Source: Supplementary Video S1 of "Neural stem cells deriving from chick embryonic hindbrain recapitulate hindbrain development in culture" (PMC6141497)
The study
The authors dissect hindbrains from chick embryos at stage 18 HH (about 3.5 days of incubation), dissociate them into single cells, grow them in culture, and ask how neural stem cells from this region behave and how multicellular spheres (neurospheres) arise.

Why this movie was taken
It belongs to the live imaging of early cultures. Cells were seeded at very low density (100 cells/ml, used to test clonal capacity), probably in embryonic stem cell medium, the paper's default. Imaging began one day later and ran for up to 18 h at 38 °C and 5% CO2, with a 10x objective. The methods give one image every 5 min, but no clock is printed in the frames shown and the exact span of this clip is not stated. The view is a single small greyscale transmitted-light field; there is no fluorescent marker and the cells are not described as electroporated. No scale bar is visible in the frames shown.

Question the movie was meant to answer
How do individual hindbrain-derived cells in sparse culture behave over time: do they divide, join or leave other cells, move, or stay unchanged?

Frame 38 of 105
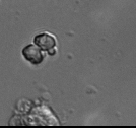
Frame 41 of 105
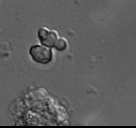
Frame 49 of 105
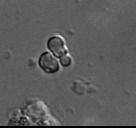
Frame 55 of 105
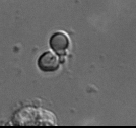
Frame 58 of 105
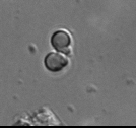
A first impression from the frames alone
Two opposed lobes compete and the later one takes nearly all the cytoplasm. Seen: a ball forms first on one flank (38-39), then a second lobe on the opposite side. By 45 the cell is a three-body chain. The central body merges with the later lobe (48-49), while the ball shrinks through a narrow collar to a knob (51-55) and disappears. The later lobe becomes the lasting large round body. Inference: lobes sharing cytoplasm through open necks under cortical tension should be unstable, because the smaller or more tense one drains into the other. This would be symmetry breaking from two poles to one front. That the first-formed lobe loses suggests its cortex matured and contracted, so lobe age may help choose the winner.

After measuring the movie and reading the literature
One cell's two bulges merge back into one
In one floating chick hindbrain cell (1 of the 2 cells filmed), two bulges formed on opposite sides and nearly all the contents ended in one while the other shrank away, so the stage the paper pictures as a dividing cell was reversed in later frames.

This is one event in one cell. Lobe age cannot be tested with one event, the mechanism cannot be tested without markers, and the volume test is only just sharp enough to notice loss of the ball.

The movie shows two touching hindbrain cells, both restless and blebbing. From frame 38 one puts out a ball, and within a frame or two a lobe on the opposite side. By 44-46 it is a chain of three bodies. The body then runs into the second lobe, and the first ball dwindles behind a collar and is gone by 57-58. The first reader's description is right.

Fitted volumes agree. The losing ball peaks at 589 px3 at 47-48 and falls to 14 by 56; the winner rises from 289 at 41 to 2665 at 58. The total is 2545-2653 at 47-48 and 2789 at 58, so there is no ball-sized fall. But totals scatter by about 25%, dip 5-7% at 48-50 and drift upwards to the end, while the ball is only 22-25% of the cell. Shedding is disfavoured, not excluded. By-eye volumes of the partner show no gain, which speaks against uptake.

The wider interpretation fares less well. Both lobes first grew together, so they were not draining each other from the start. The winner was already larger at 44. The ball's site was empty at 37 and the ball looked collapsed at 40, so its age is unknown. Its neck at 43-46 was as dark as contacts between separate cells, so a closed neck at 45 is not excluded in that frame, although the later shrinkage suggests it was open or reopened. The partner cell grew a lobe holding roughly half its volume from 58 and kept both parts to the end. So a winner-takes-all rule holds in 1 of 2 cells. Three other movies gave no comparable pair.

The paper's text, Figure 2A and the legend of this movie present a single cell dividing. The last panel resembles frame 45, the three-body stage (matched by eye). Later frames show that stage reversing, so division is unlikely for frames 38-58. The partner's later, lasting split could still be division; there is no nuclear marker.

Flow of cytoplasm among blebs without volume change and the rise of one stable bleb are known. Blebbing of a dying cell remains possible, since motion stops and the bodies turn smooth. I call this a new case of a known kind, useful mainly as a caution when reading lobes as daughter cells.

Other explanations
1. Division (the paper's reading), for frames 38-58: about 8%. For: a waist between L2 and C, three bodies at 45. Against: L2 and C become one, L1 disappears, and the cell is one round body with a knob by 58. The partner's split at 58-66 is a different event: it persists to the end, and division there is not excluded.
2. Shedding or loss of L1: about 10%. For: volume error is near the effect size, totals dip 5-7% at 48-50, upward drift could mask loss. Against: the ball shrinks gradually in place, is still attached at 53-56, and no free ball is seen.
3. Uptake by the partner: about 7%. For: L1 touches it, and the partner bulges at about the same place at 58-60. Against: by-eye partner totals show no gain (3361 at 49, 3478 at 53, 3255 at 57, 3403 at 58, 3388 at 60). The automatic partner fits at 47-56 overran the outline, so a cleaner test was not made.
4. Blebbing of a stressed or dying cell, as the cause of the same shape change: about 30%, not exclusive of the best explanation. For: movement ceases, smooth dark-rimmed balls remain, and the big body's fitted radius rises from 8.6 to 9.1. Against: it does not break into fragments. No viability marker.
5. Rotation or focus artefact: about 5%. For: the pair turns. Against: gradual loss over about 8 frames with sharp outlines.

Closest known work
Nearest opened: PMC6391022 (in part), zebrafish germ cells: cell volume is unchanged while cytoplasm moves into blebs; with several blebs, flow goes to the inflating one while distant parts retract. Same: redistribution among blebs without a clear volume change. Different: seconds not many frames, small blebs, labelled cells, no loss of one large lobe to another in the passages read.
PMC4328143 (in part), zebrafish progenitors: contractility fluctuations switch cells to one stable bleb. Same: one dominant balloon-like lobe in an embryonic cell. Different: mechanism imaged; migration.
PMC8253594 (in part), melanoma: one large leader bleb with a myosin-rich neck, other blebs retract. Different: confined cancer cells.
Not opened (abstracts only): PMC4522647 (leader blebs), PMC4632591 (bleb retraction model).
From memory, untested lead: Sedzinski et al. 2011 on cytoplasm oscillating between contractile poles; checks did not return it.
LEFT AS NEW: one example in a chick hindbrain cell of two large opposed lobes both filling and then one vanishing, and the remark that a published 'division' stage reverses.

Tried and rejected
Wide-prior ring fit failed on several lobes and was replaced by masked fits. Automatic partner fits at 47-56 overran the outline and are not used; by-eye partner volumes are used only as a rough check. Shedding: disfavoured, not excluded. Closed neck at 45: not excluded in that frame. Age rule: not supported. General winner-takes-all: contradicted in the partner. S2: one dark cell becomes two bodies at 61-70 without opposed lobes or draining; the lone round cell does not bleb visibly. S3 and S4: no comparable pair, viewed only as sampled frames.

